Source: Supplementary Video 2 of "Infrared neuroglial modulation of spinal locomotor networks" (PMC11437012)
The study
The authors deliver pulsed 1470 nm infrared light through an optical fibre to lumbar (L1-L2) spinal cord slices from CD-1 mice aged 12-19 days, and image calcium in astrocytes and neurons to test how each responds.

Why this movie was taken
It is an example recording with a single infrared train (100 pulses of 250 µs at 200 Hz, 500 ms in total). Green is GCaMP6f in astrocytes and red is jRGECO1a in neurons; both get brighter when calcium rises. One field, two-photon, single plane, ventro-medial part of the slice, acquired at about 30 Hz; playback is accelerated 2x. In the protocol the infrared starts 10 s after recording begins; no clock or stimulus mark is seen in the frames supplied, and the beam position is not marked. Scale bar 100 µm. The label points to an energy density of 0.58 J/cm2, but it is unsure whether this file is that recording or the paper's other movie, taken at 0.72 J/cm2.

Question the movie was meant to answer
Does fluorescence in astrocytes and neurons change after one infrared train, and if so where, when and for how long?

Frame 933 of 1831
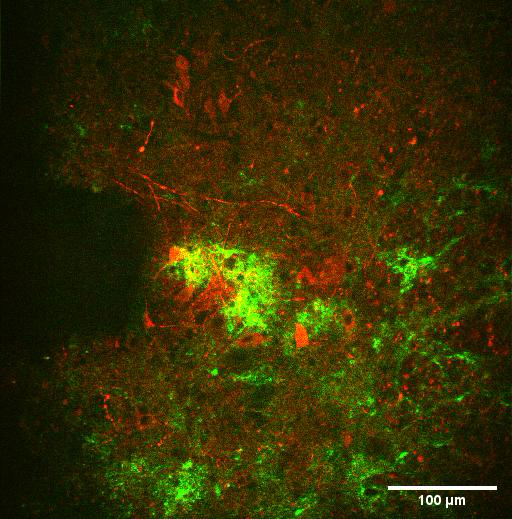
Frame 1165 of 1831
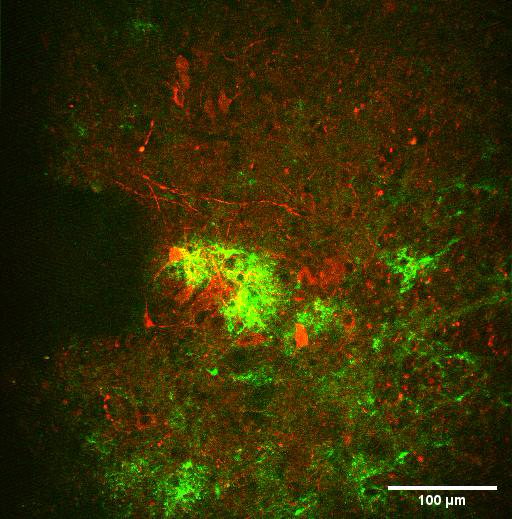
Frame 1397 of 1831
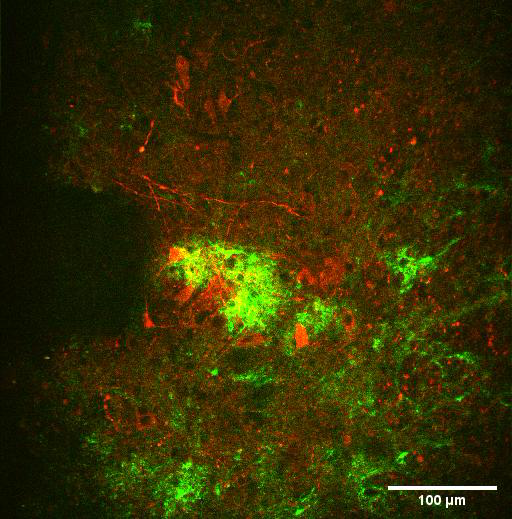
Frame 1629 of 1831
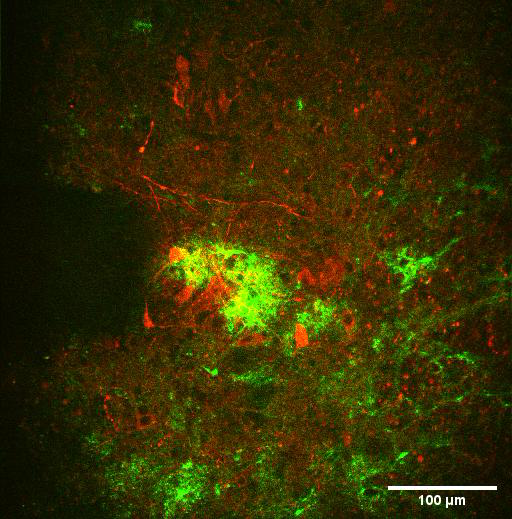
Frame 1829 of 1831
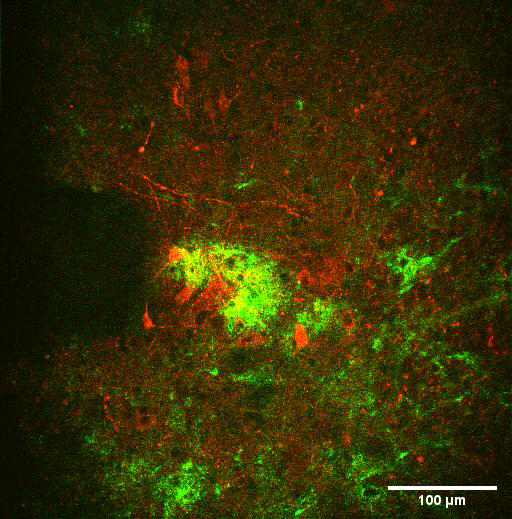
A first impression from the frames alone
Neurons on the notch side appear to load one after another, long after the heat has gone. The ring-like soma and nearby neurites gain jRGECO1a within about a second of the train. A broad profile becomes distinct only over tens of seconds. The corner neuron stays at baseline until about 39 s, then creeps up about 30% by 54 s. The corner neuron lies roughly 70 µm from the patch centre, so its 28 s delay implies only a few µm/s. That is much slower than the astrocyte spread earlier in this movie and slower than classical spreading depolarization. Slow release of potassium, glutamate or ATP from injured cells, or delayed failure of calcium clearance, could do this. Slow local swelling that changes focus remains possible. If real, the injury was still recruiting neurons when the recording ended.

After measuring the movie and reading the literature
One injured nerve cell brightens late, without spread
After a too-strong infrared pulse left a lasting bright patch in one mouse spinal cord slice, one nerve-cell profile inside the patch brightened about 13 seconds later than the tissue around it, and one small cell beside the optical fibre crept up later still, but there was no wave passing from cell to cell and the second cell may only be drifting through focus.

Two cells do brighten late, but they do not form a sequence. What cannot be tested comes first: there is no calcium-insensitive dye, no z-stack, no drug and no second damaged slice. Calcium, injury and mechanism are therefore inferences about one cell each.

The file is probably the overdose recording. Fig 3, stated as 0.58 J/cm2, shows the field of the other video, and only this one has the lasting patch that the supplement assigns to 0.72. The dark notch is probably the shadow of the 105 um-core fibre, so the patch lies in front of its tip.

Most of the patch is half-way up by 13-15 s. One area is late: 201 pixels that match the broad profile, half-way at about 26 s. Tissue 10-18 pixels to either side mostly rose at 12-15 s. I first read this as a cell filling from its injured end at about 1 um/s. A control with parallel lines removed that: the time jumps where the axis enters the profile and is then almost constant, 25.6-27.2 s. So one profile lags its surroundings; no direction or speed is shown. Local swelling remains possible, since the neighbouring ring area shifts by up to 0.75 pixel, and green glow also rises there.

The corner neuron is flat until 29-31 s, not 39 s, then gains 36-37% while green stays flat. It is 1 of 210 red peaks outside the patch to do so. Several measurements go against calcium. The other movie, without a patch, shows a smaller creep at the same spot from about 30 s. Its time course follows a drift shared by the whole field. A thin process beside it dims, and one edge spot just above it also rises 10-13%. For calcium: the drift is equally large in both movies, yet 0 of 222 far structures exceed 10% while this cell ends at 26%. I put delayed calcium at 40%.

A spreading front is rejected: the broad profile (28 um) follows the ring (40 um), most structures at 56-73 um stay flat, and the red patch profile barely changes after 31 s.

The source reports only a sustained rise and plots no neuronal time course at this dose in Figs 1-5; Figs 6 and 7 were not opened. The nearest opened paper describes calcium-filled injured neurons in neonatal slices over hours. What is left as new is one lagging profile in one slice.

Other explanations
1) Front recruiting neurons at a few um/s: about 5%. FOR: the farthest of three chosen cells is last. AGAINST: ring (40 um) before broad profile (28 um), most peaks at 56-73 um flat, red radial profile nearly fixed after 31 s, one late area only. 
2) Focus drift, corner neuron: about 42%. FOR: structures across the field drift together in the same period, and the corner trace follows that shared component (r = -0.97 in this movie, 0.77 in the other; two slow ramps correlate easily, so weak); the other movie has the same late creep there; the thin horizontal process dims 64 to 50. AGAINST: drift size is equal in both movies (rms 0.033 and 0.035), yet 0 of 222 far structures exceed +10% while the corner ends at +26%. 
3) Fibre creep unmasking the cell: about 13%. FOR: it sits at the corner of the shadow, and one edge spot just above it rises 10-13%. AGAINST: the other 8 of 9 edge spots stay within 0.94-1.03; green in the box does not rise; top and bottom red edges hold to about 0.5 px after 30 s. 
4) Swelling bringing the broad profile into focus: about 30%. FOR: 0.5-0.75 px local shift. AGAINST: the shift is nearly complete by frames 650-750, while brightness keeps rising to the end. 
5) Bleed-through or display scaling: under 3% for the corner; green flat, reference tissue 0.99.

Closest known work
Nearest, opened: PMC11232372 (passages). Same: injured, calcium-filled neurons in neonatal mouse slices, more with longer incubation. Differs: cutting injury over hours in cortex. Left as new: one profile lagging its lesion surroundings by about 13 s after infrared heat. 
PMC11437012 (source, opened): sustained rise at the damage threshold; no neuronal time course. 
PMC11782206 (opened, passages): cortical impact, calcium wave across cortex within about 30 s; here no wave. 
PMC8105372 (opened, passages): infrared up to 0.70 J/cm2 in cortex, no baseline rise; undamaged counterpart. 
PMC13481085 (opened, passages): infrared on cultured neurons, calcium rise linked to membrane damage by propidium iodide. 
PMC12502544 (opened, passages): persistent calcium in beaded dendrites after NMDA and 4-AP, P11-19. 
PMC4916329 (opened, passages): overdriven neurons and microglia; not close. 
PMC9313431 (abstract in search only): delayed calcium deregulation after glutamate in culture.

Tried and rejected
Filling along the cell at 1-1.5 um/s: my own first reading; withdrawn after a check. Fixed-level crossing times do move along the axis (50 units: 16 to 37 s), but amplitude tapers from 165 to 35 there, which alone would delay crossing. Outward front: rejected. Drift in plane at the corner: at most 0.25 px. Bleed-through: green flat. The shadow-edge test beside the neuron was too noisy to use. Half-maximum area of the corner soma doubled, but its peak is clipped at 255, so not used as swelling. One local-shift script failed and was rerun.

